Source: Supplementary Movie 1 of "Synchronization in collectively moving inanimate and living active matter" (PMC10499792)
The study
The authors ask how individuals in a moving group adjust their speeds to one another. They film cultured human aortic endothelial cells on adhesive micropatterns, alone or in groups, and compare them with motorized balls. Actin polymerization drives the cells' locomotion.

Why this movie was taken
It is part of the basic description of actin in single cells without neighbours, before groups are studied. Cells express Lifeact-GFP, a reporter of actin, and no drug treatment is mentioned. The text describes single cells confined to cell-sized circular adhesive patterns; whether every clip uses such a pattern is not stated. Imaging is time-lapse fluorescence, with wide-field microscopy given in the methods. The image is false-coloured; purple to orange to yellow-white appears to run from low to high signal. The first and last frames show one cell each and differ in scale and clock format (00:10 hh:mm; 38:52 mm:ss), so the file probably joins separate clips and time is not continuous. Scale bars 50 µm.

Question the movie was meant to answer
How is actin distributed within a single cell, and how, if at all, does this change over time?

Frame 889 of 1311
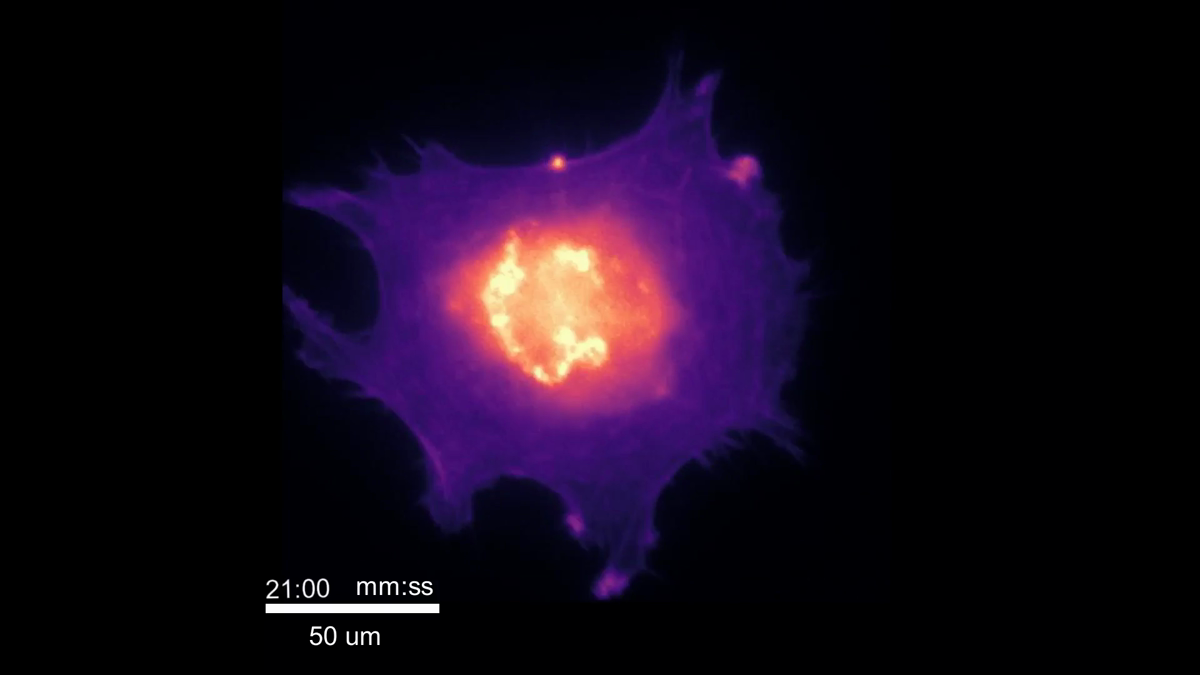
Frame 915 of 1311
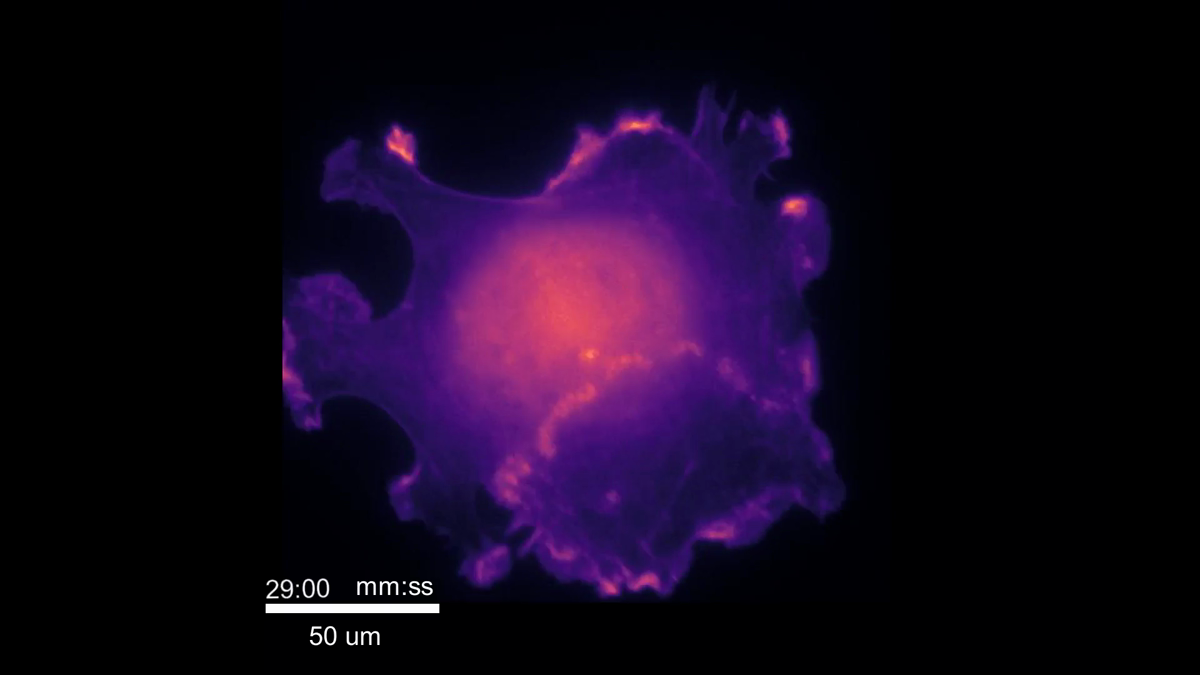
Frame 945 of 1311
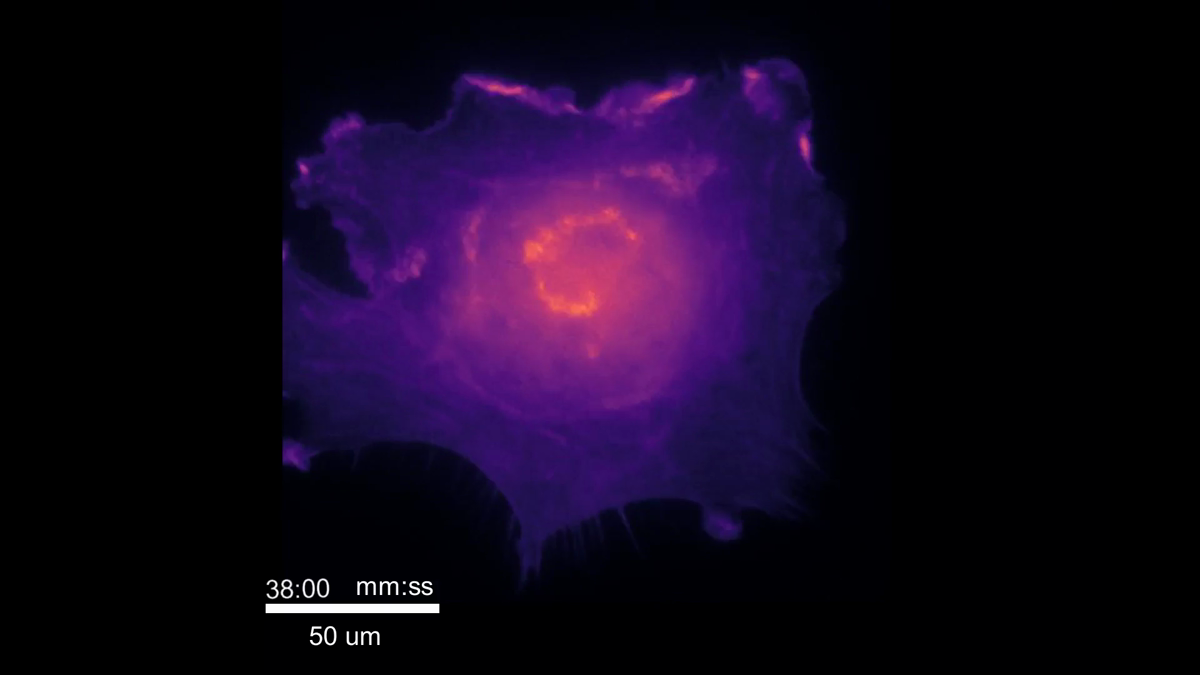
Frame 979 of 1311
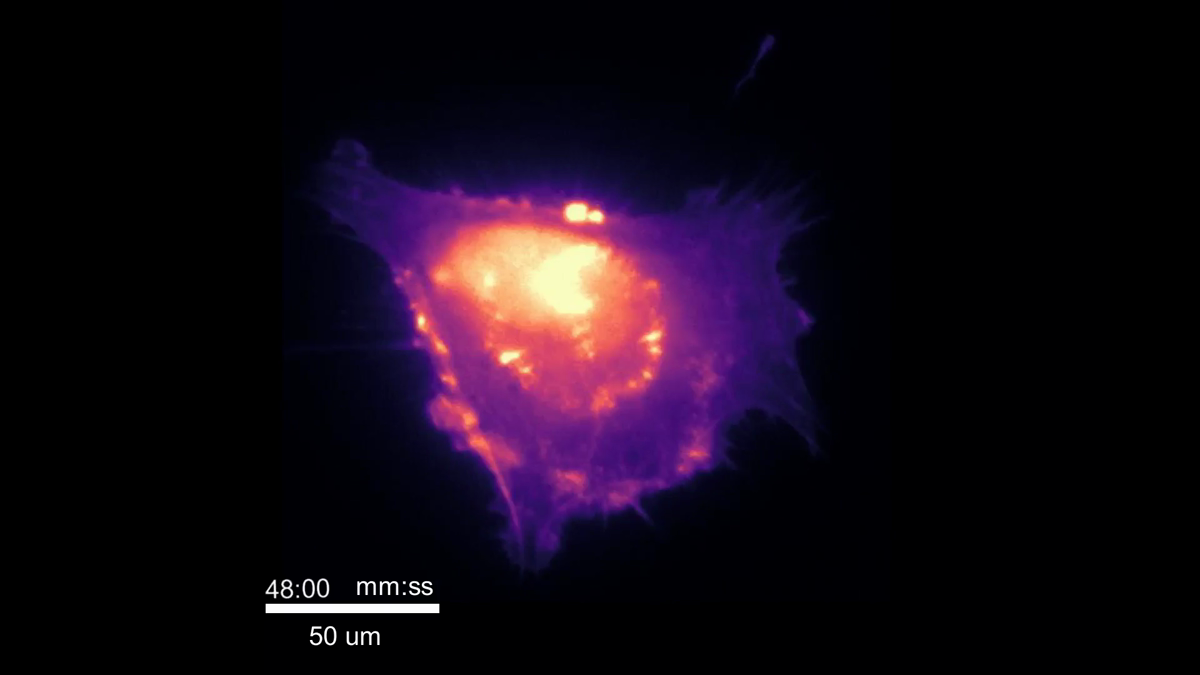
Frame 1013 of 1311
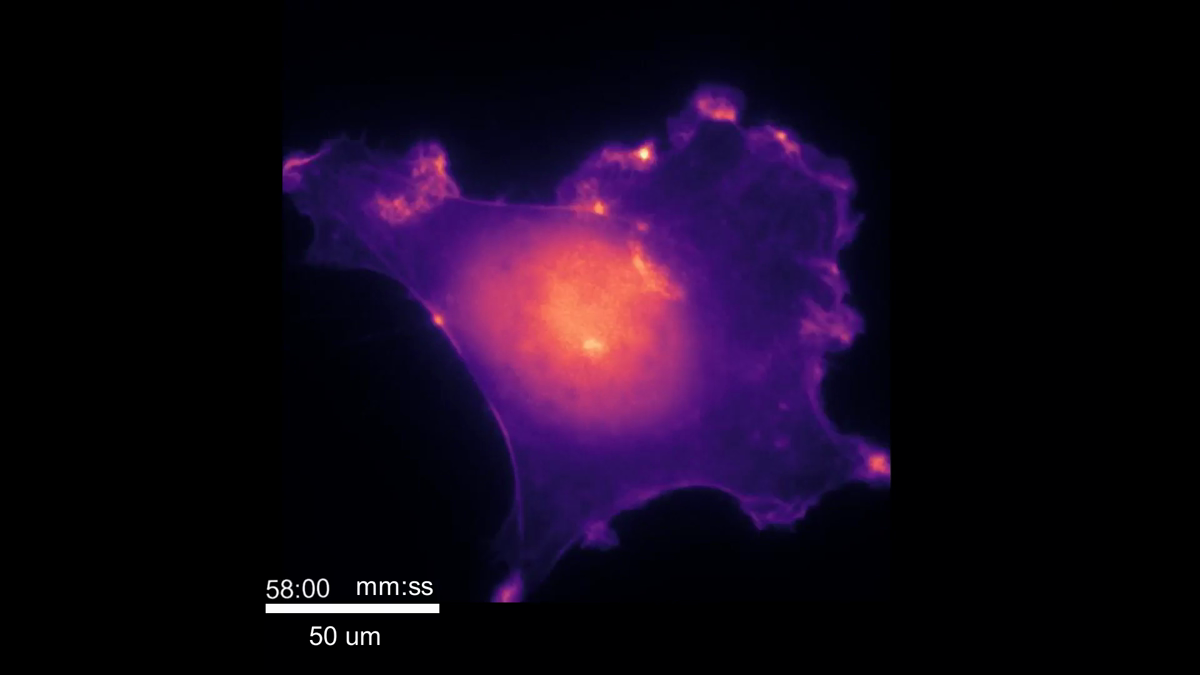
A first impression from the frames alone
Thin fronts in two cells differ about twofold in speed and wavelength but may share a refiring time near 5-7 minutes. Seen: the spiral cell turns in about 6 min, with fronts at 4-5 µm/min and successive arms roughly 30 µm apart (frame 874). In the complex cell, nested arcs lie only about 13 µm apart (my rough reading at 12:12, 24:12 and 28:12) and move at 2-3 µm/min. Inference: spacing divided by speed gives about 5 min, close to the spiral period. If real, the recovery clock is conserved while front speed varies. Speed would then be set by something else, such as activator spread, nucleator supply, membrane tension or the surface used. The notes report speeds but never compare periods between cells.

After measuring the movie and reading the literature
Actin waves return every five to six minutes
In two of two cells with thin actin waves, the waves tend to return to a spot after about 4.7 or 5.8 minutes, but the claimed twofold speed difference measures smaller and may vanish because the movie's and the figure's scale bars disagree for one cell.

The idea was that two endothelial cells with thin actin fronts share a refiring time of 5-7 minutes although their fronts differ about twofold in speed and spacing. The decisive test, period against speed in many cells with a trusted ruler, cannot be run: there are two such cells, and the ruler of one is in doubt.

The fronts are real and travelling, and kymographs show them coming back. Fixed points in the curl-bearing cell refire most often at 4.73 min (95% 4.60-4.89), in four of four quadrants. In the spiral cell the value is 5.85 min in two of two episodes. Random firing times with a dead time do not give these peaks, though that control treats neighbouring pixels as independent. The rhythm is loose: fewer than half of the intervals in the curl-bearing cell fall between 4 and 7 min, one of five time windows has no peak, and its period moves from 4.5 to 5.1 min between halves. The two cells are therefore similar, not equal.

The twofold contrast fails. By the movie's bars the fronts run at 4.0 and 2.8 µm/min, a ratio of 1.45, and arms lie 24 and 15 µm apart. Allowing for a synthetic bias of up to 7% and for the effect of sampling, the ratio could reach about 1.65.

Even that contrast may be a calibration error. Supplementary Fig. 1b shows the spiral cell at a moment matching 12 min in the clip; its bar makes the cell about 1.6 times smaller than the movie's bar does. The same comparison for the other cell agrees within about 6% (read by eye). Both clips carry a bar of exactly 173 pixels. With the figure's bar the two cells would have the same speed and spacing. Which bar is right is unknown; a copied overlay is my inference.

Cause is untested. Fronts that follow within 4-5 min are not slower than late ones, so nothing here shows recovery limiting speed, though the shortest gaps are noisy. A third cell in the same movie, with broad patches, lacks a 5-minute rhythm, and neither of the two other movies opened offered nested thin fronts.

The source paper shows the re-emerging spiral and reports wave frequencies that vary 2.5-fold between line-bound cells, but gives no period for these two. In fibroblast ruffles, spirals turn in 5-10 min depending on the cell and a 6 min recurrence is typical on discs. What is left as new is two period values in aortic endothelial cells. Raw pixel sizes would settle the scale.

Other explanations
1) Conserved recovery clock with cell-specific speed (the reader's idea): 0.12. For: periods differ by 24%, speeds by 45% on the movie bars. Against: period intervals do not overlap, the complex cell drifts from 4.5 to 5.1 min, only 2 cells, scale conflict; source wave frequencies vary 2.5-fold across 20 line-bound cells.
2) Period and speed both truly differ between cells: 0.33. For: at face value both are larger in the spiral cell, and the period difference does not depend on the ruler. Against: speed depends on the movie bar; 2 cells cannot give a relation.
3) Speed limited by time since the previous front: 0.05. Against: in the complex cell fronts after 4.3-5.4 min run 3.1 µm/min and after 12-40 min 2.6, so short gaps do not slow them. After 2.5-4.3 min the median is 2.8 with wide spread, so a mild slowing at the shortest gaps is not excluded; subsampled data show little trend.
4) Sampling or fitting artefact for the period: unlikely; subsampling gives 4.86 min and synthetic periods are recovered.

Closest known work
Nearest: PMC4289068 (passages opened): actin waves (circular dorsal ruffles) in fibroblasts; spirals rotate in 5-10 min, varying among cells; on discs a typical 6 min recurrence at 0.10 µm/s by autocorrelation. Same kind of timing; cell type and dorsal structure differ. Left as new: only the 4.7 and 5.8 min values in 2 aortic endothelial cells.
PMC10499792 (source, opened): shows the spiral re-emerging and wave frequencies that differ between cells, without this period.
PMC5762918 (passages opened): mast-cell cortical waves; mild osmotic shock lengthens the period without changing speed, so the two can be uncoupled, in the opposite sense and in faster waves.
PMC3206032 (listing only, not opened): ventral F-actin waves in mammalian cells.

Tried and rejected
Synthetic spirals: periods recovered; the faster speed read up to 7% low. Subsampling, quadrants, halves and nucleus exclusion (19). Random-time surrogates and 13-min windows (37): one of five windows has no peak. Within-cell dispersion (20): no clear slowing. Front thickness as a ruler (27): undecisive. The 'Internal Waves' cell (19): weak peak near 17 min with wide bootstrap, median interval 9 min, using mm:ss for its clock. Supp. Fig. 1c says 32 min against a 38:52 clip; a possible clock mismatch I could not resolve, since the figure's top frame matches about 10 min into the clip.

